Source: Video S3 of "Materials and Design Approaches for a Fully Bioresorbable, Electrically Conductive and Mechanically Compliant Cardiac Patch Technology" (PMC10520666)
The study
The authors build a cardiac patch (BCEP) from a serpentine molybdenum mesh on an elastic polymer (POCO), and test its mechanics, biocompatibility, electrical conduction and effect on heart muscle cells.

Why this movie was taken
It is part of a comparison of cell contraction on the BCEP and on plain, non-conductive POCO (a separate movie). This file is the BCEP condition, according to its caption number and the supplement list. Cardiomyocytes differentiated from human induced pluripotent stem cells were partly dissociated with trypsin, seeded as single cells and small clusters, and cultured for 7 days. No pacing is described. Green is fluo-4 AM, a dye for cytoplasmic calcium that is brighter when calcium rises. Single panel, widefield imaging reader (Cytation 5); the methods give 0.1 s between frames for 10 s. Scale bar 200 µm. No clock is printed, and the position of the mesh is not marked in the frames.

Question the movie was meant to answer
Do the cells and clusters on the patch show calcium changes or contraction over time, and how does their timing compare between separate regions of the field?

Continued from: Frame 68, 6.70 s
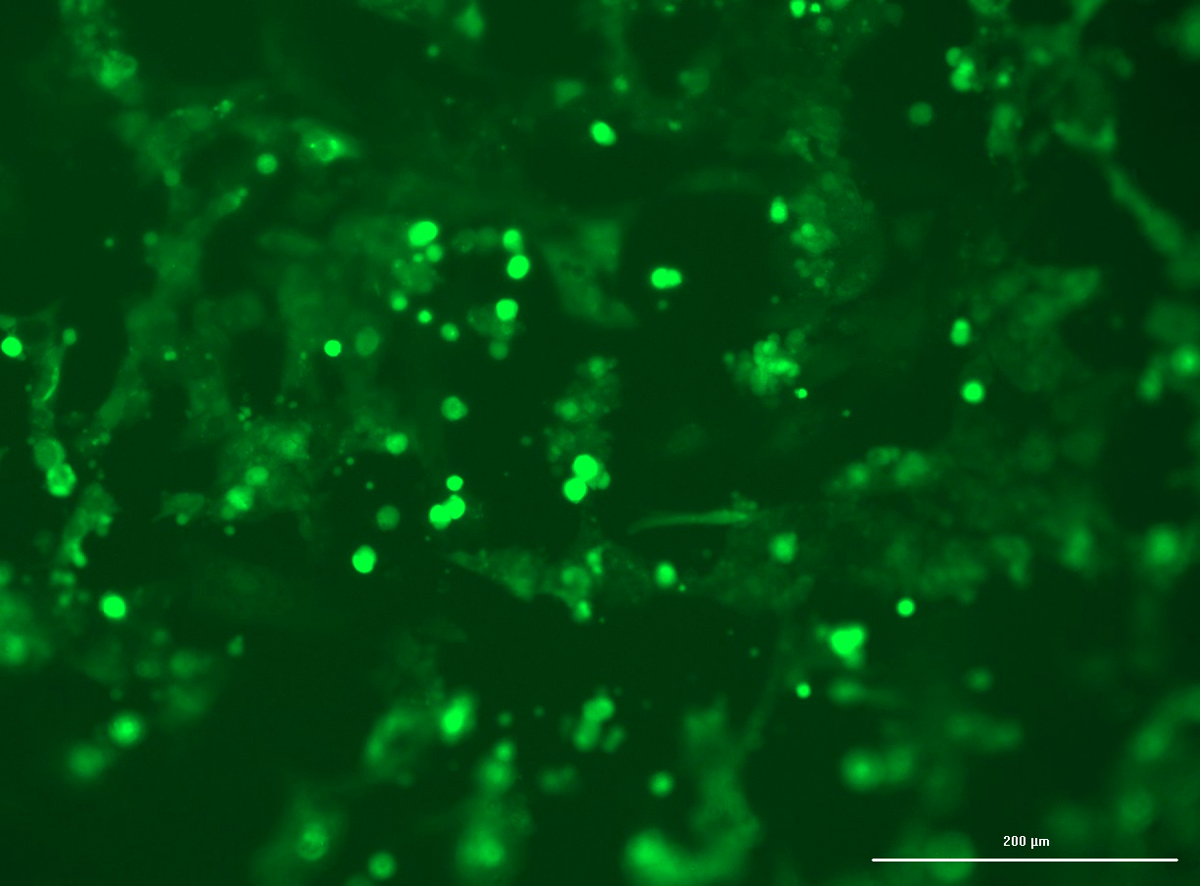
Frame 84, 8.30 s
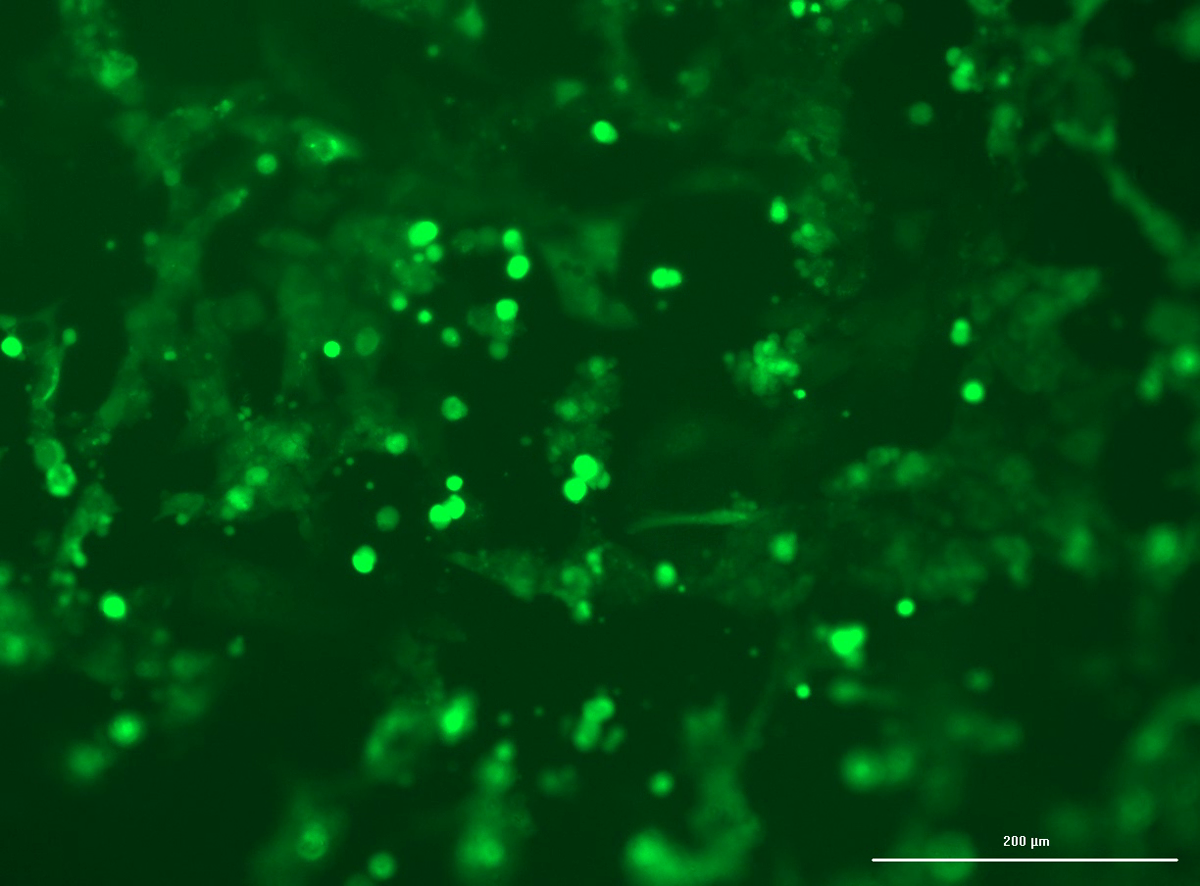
The whole field beats again in this interval. The right-hand network fires at about 7.24 s, the left-hand sheets and lower-left cells rejoin at about 7.28 s, and the ring-shaped group follows at about 7.47 s, a lag of only 0.23 s. After a skipped beat the left side had twice as long to recover, and conduction to it succeeded with the ring group's delay shortened, as expected when incomplete recovery is what limits the link. By 8.30 s all these groups are back at rest.

One cell group at the lower edge of the field behaves differently. It brightens by itself at about 6.9 s, roughly 0.8 s after one network beat and 0.35 s before the next, and fades over about a second. It did not fire with earlier beats, so this is probably local spontaneous activity in poorly connected cells.

The faint out-of-focus ring crosses toward the gap above the elongated cell, covering roughly 180 µm. The elongated cell brightens near 8.1 s as this haze passes, out of step with the beat, so that change is not a transient. Near the surface, rounded cells move only 1–3 µm.

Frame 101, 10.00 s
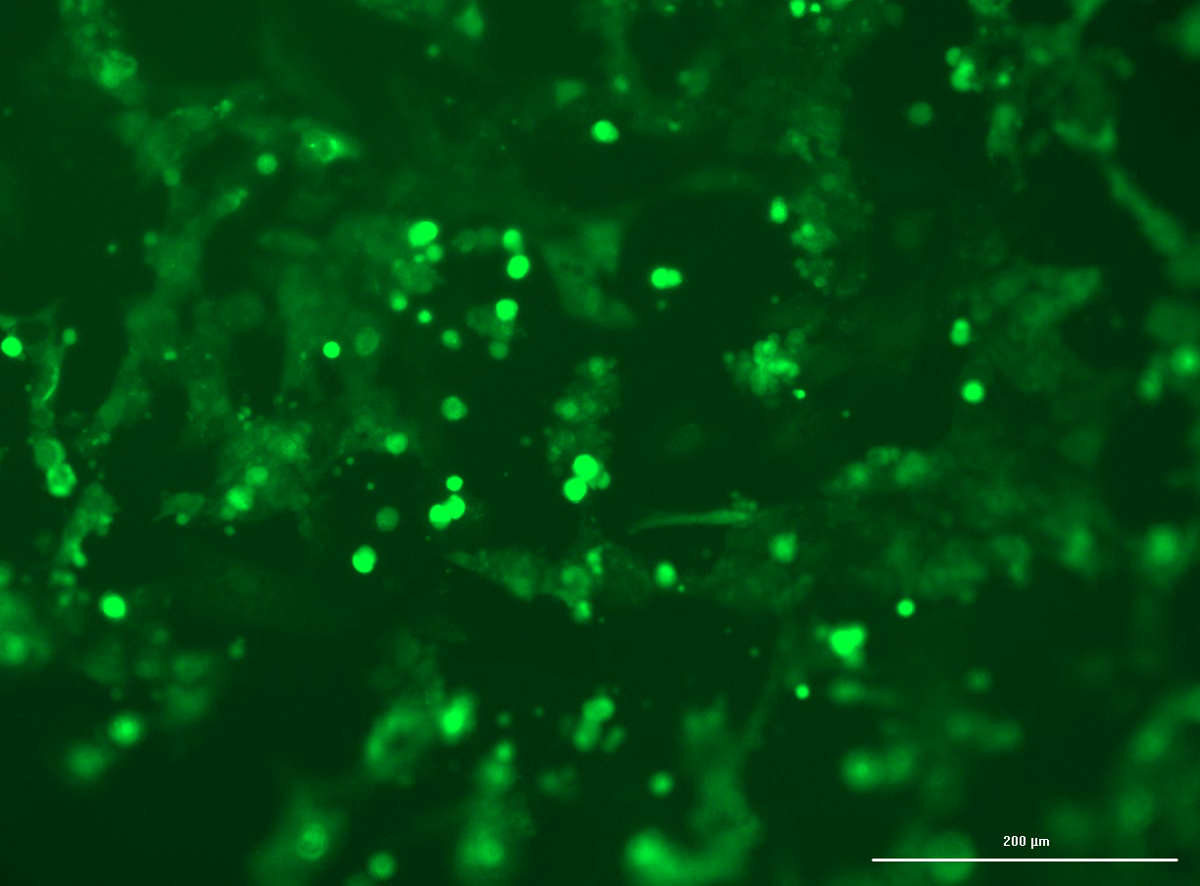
The network ends the recording still beating, with the left side answering only every second beat. At about 8.35 s fluo-4 jumps in the right-hand network alone, while the left-hand sheets and the ring-shaped group stay at rest. At about 9.53 s the right-hand network fires again, the left-hand sheets follow at about 9.57 s and the ring group at about 9.77 s, peaking at 9.90 s and starting to fall at 10.00 s. Blocked and conducted beats alternate as they did in the previous two cycles, so this is 2:1 block between the two sides. A source beating every 1.1–1.2 s is probably outrunning the recovery of a narrow or weakly coupled bridge.

The attached tissue still shows no clear stroke with these transients, and the loose rounded cells stay put to within about a micrometre. Most of the brightest rounded cells do not visibly cycle, but many are saturated, which would hide a transient. The floating haze has left the gap above the elongated cell.

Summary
These iPSC-derived cardiomyocytes form a patchy network that beats spontaneously throughout the 10 s. The right-hand network fires nine calcium transients, at about 0.25, 1.45, 2.62, 3.78, 4.95, 6.08, 7.24, 8.35 and 9.53 s: every 1.1–1.2 s, near 52 per minute. Each rises within 0.1–0.2 s and decays with a time constant of about 0.3–0.4 s, which fits sarcoplasmic release followed by SERCA and sodium-calcium exchange. The left-hand sheets follow within about 0.1 s for the first five beats, then miss every second one (6.08 and 8.35 s). The ring-shaped group comes last; its lag grows from 0.25 to 0.33 to 0.38 s, it drops the 3.78 s beat, and from then on it answers every second beat.

The transients ride on slow dimming of cells and gaps alike. The obvious motion is passive: a few loose, bright cells are carried one way and slow together, as in the kymograph, with no return strokes.

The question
For calcium the answer is yes: separate regions show regular transients. Their timing is linked but not uniform, with fixed order, delays and intermittent block from one side to the other. For contraction the movie gives no clear answer. Attached sheets shift by only about 0.1 µm per beat, too little to tell from the brightening itself, while a uniform 0.4 µm shift would have been detected. Rigid attachment, weak force, or local shortening below this limit could explain that.

The condition is uncertain. This file is listed as the BCEP, but no mesh is visible. The companion file, listed as plain POCO, shows dark serpentine tracks like the mesh, and there nearly all the active tissue rises on every beat within about 0.1–0.2 s, at a similar rate. The two files may be swapped, or this may be a mesh-free part of a patch. If they are swapped, intermittent block on POCO and synchrony on the mesh would fit the authors' aim, but two fields with different cell cover cannot show that the mesh is the cause.

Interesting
1. The growing delay followed by a dropped beat in the ring group, and the later 2:1 block of the left side, suggest Wenckebach-like, recovery-limited conduction through weak bridges. I'm confident in the pattern and moderately confident in the cause; the delays come from 0.1 s frames. Slower and faster pacing with voltage imaging, and connexin-43 staining of the gaps, would test it.

2. The right-hand edge often leads by a few hundredths of a second, so the pacemaker is probably beyond it. One lower-edge group fires alone at 6.9 s, so independent spontaneous activity also exists. Confidence in the first is low to moderate. A wider field, faster imaging and cutting the connecting process would help.

3. Most of the brightest rounded cells do not cycle, and several are loose. They may be injured cells with sustained high calcium, but many are saturated, so transients could be hidden. A shorter exposure, a viability dye and a gentle wash would separate these.

